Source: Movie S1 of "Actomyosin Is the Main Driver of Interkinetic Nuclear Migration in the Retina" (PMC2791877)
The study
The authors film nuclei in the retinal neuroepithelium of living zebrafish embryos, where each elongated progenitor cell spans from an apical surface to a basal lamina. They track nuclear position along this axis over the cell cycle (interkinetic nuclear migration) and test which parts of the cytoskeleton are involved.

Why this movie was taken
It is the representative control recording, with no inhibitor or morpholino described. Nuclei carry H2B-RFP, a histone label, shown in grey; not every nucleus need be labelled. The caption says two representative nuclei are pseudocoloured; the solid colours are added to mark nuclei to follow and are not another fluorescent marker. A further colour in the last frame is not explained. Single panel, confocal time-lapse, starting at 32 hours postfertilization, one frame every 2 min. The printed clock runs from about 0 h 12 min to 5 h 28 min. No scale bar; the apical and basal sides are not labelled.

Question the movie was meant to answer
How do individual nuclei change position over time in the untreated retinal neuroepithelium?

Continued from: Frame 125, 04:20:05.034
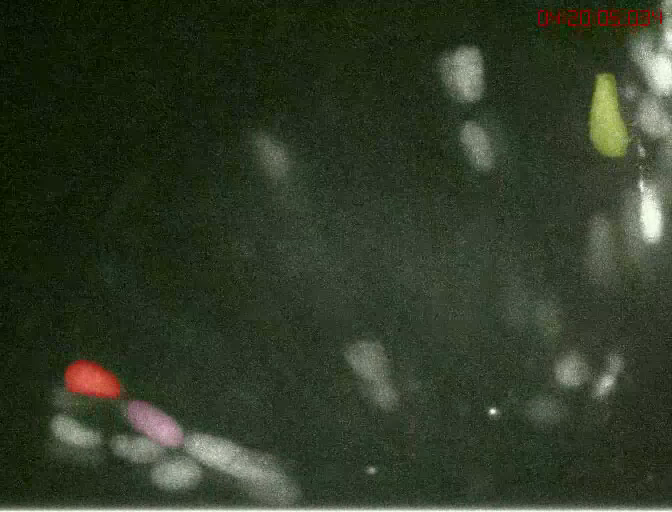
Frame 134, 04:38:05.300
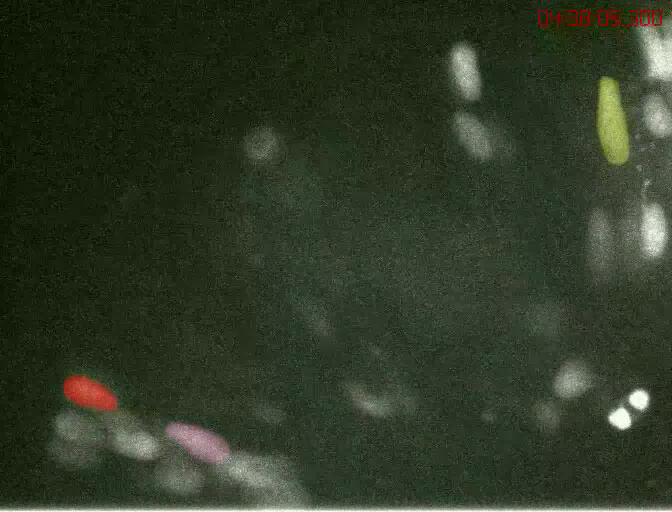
The nucleus midway between the two arms enters mitosis, so its earlier apical shift now reads as a short pre-mitotic migration. It swells into a broad, dim, mottled disc by 04:30, then by 04:38 its chromatin is gathered into a compact ring-like ball at the convex edge. That sequence fits prophase giving way to prometaphase, or a plate seen face-on.

The marked sisters part company as the paler one makes its longest basal run. Its nucleus travels about three-quarters of its length, nearly half of that by 04:24, then continues more slowly until it meets the long nuclei ahead. The edge sister and the tracked nucleus on the other arm hardly change depth, arguing against tissue drift. Weak active transport or room opening as the nuclei ahead also edge basally could each contribute.

On the concave side, the compact body turns intensely bright again by 04:24, elongates with irregular lobes by 04:32 and forms two separate masses by 04:36. Its lobed shape and basal position favour a fragmenting, dying cell, although the final pair alone could resemble anaphase.

The tracked nucleus slims, while its basal neighbour slips basally by about a quarter of its length; the strand between them breaks into fainter specks.

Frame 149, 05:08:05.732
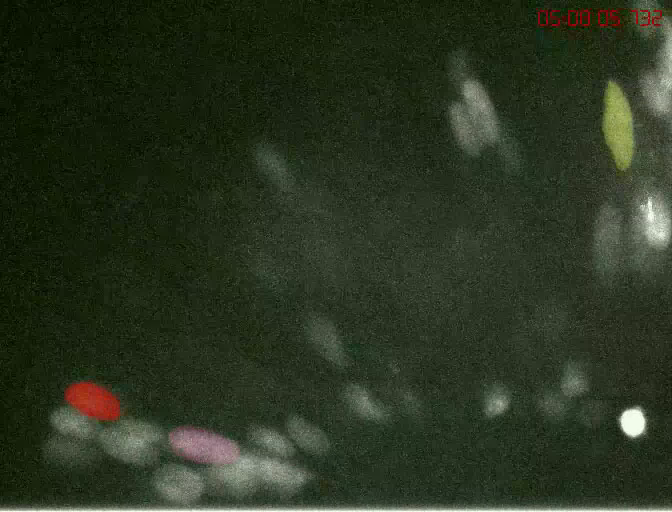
The cell midway between the two arms leaves mitosis. Its chromatin stays a compact, bright ball at the convex edge until 04:42, looks obliquely two-lobed at 04:44, and by 04:46 is a smooth oval that settles slightly basally and lengthens along the apicobasal axis. Division is probable, but only one daughter remains visible; the other has probably parted out of the focal plane.

In the isolated cell's column, the more apical of the two bright ovals slides about two-thirds of its length basally in 30 minutes, more quickly after 04:58, and ends beside the lower one. The lower nucleus hardly moves and neither rounds up, so drift cannot explain the slide. Nuclei can evidently pass each other in this crowded epithelium, through passive displacement or weak active transport.

On the concave side, the two bright masses come together by 04:48, look bilobed again at 04:54 and form one smooth, compact ball by about 05:00. They rejoin instead of decondensing apart, which fits condensed chromatin in a dying cell.

The marked sisters move basally only slightly. Two nuclei emerge beyond the paler one without visible mitosis, probably entering the focal plane. The tracked nucleus holds its depth, while a bright strand now overlies its basal neighbour, consistent with chromatin debris.

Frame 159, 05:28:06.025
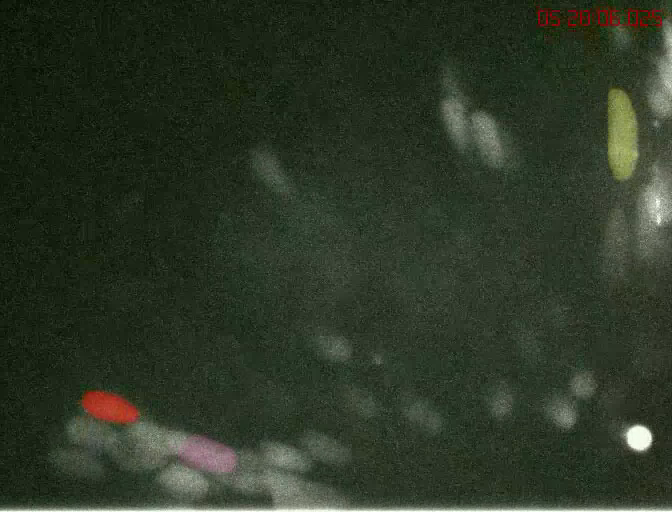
The progenitors end the recording still in slow, uneven interphase movement, with no new mitotic run. In the isolated cell's column, the nucleus that had just drawn level with its neighbour slides past it, ending about half its length more basal. Nearly all of this happens by 05:18, and it then slips back slightly. Its neighbour edges apically meanwhile, so drift cannot explain the exchange; crowding or weak transport within the cells could.

The edge sister moves basally by about a third of its length, mostly by 05:12, but adjacent nuclei share much of that shift, while the paler sister moves less. The tracked nucleus's small basal shift also fits drift.

The condensed ball stays compact, supporting a dying cell. Specks and the strand near the tracked nucleus come and go, consistent with mobile debris.

Across this control recording, directed apical travel preceded mitosis, as a fast burst in one cell and more gradually in two others, whereas interphase nuclei wandered, paused and reversed; the tracked nucleus on this arm never divided, and presumed sisters reached different depths.

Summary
The retinal neuroepithelium is a single layer of elongated progenitors whose nuclei sit at different depths. Cells bring nuclei to the presumed apical edge to divide, then let them drift back during interphase. H2B-RFP shows this in scattered cells. From about 00:48, one tracked nucleus ran apically after little earlier movement, covering about three-fifths of its length in its first four minutes. It rounded at the edge by about 01:10, and its probable sister's condensed chromatin lay beside it by 01:22. An unmarked neighbour showed a metaphase-like bar at 01:20 and separate masses at 01:28. A second cell crept apically from about 02:06, moved fastest between 02:34 and 02:42, formed a bar at 03:16 and separated its chromatin by 03:18. A nucleus midway along the arc shifted apically from about 04:10, swelled by 04:30, condensed by 04:38 and left mitosis by 04:46. A neighbour of the marked sisters also condensed at 02:56 and probably divided. Daughter nuclei then returned slowly, with pauses and reversals. The other tracked nucleus drifted basally by roughly four-fifths of its length until about 01:08, wavered, crept about half a length back apically between 02:40 and 04:16, and never divided. Known candidate forces are actomyosin and microtubule motors; neither was labelled here.

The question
The movie answers this partly. Interphase nuclei mostly wander slowly, and adjacent nuclei can move in opposite directions, so tissue drift is not the whole explanation. Directed apical movement precedes mitosis, seen best from 00:48 to 01:14, more gradually from 02:06 to 03:16, and over a short distance from 04:10 to 04:38. The frames at 00:12 and 01:52 show the net result: one tracked nucleus has gone to the apical edge, the other has shifted basally. The presumed sisters were about equally close at 02:30 and 04:00, despite a brief parting near 03:38, and nearly twice as far apart at 05:28. Few cells are followed, apical and basal are inferred, the overlay hides much of the first division and makes nuclear shape unreliable, some nuclei enter or leave the focal plane, and no force generator is tested.

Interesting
First, the presumed sisters reached different depths, with the paler one moving about three-quarters of its length basally between 04:20 and 04:38, after a similar step around 03:36 had reversed. This could reflect unequal fate, cell-cycle length or simply local space. Divergence is clear, sisterhood probable, cause unknown. Lineage tracing with membrane and cell-cycle or fate reporters would test it.

Second, interphase nuclei passed one another, notably in the isolated cell's column from 04:58 to 05:18, and some slid basally near rounding cells. Crowding could drive basal return passively: in other neuroepithelia, blocking apical movement before mitosis slows basal return, and in mouse cortex tissue elasticity helps push daughter nuclei basally (PMC5931692). I am fairly sure of the passing, unsure of the force here. Labelling all nuclei in three dimensions, blocking mitotic entry locally or ablating neighbours would test it.

Third, compact, bright bodies moved back and forth, and one on the concave side became a smooth ball by about 05:00. They probably report chromatin from dying cells. Microglial precursors at this stage lie mostly between retina and lens and enter retinal tissue only from about 42 hours (PMC8651297), so a neighbouring progenitor is the likelier carrier within the epithelium. I am moderately confident of death, not of handling. Annexin V or a caspase reporter, with membrane and phagocyte labels, would test both.

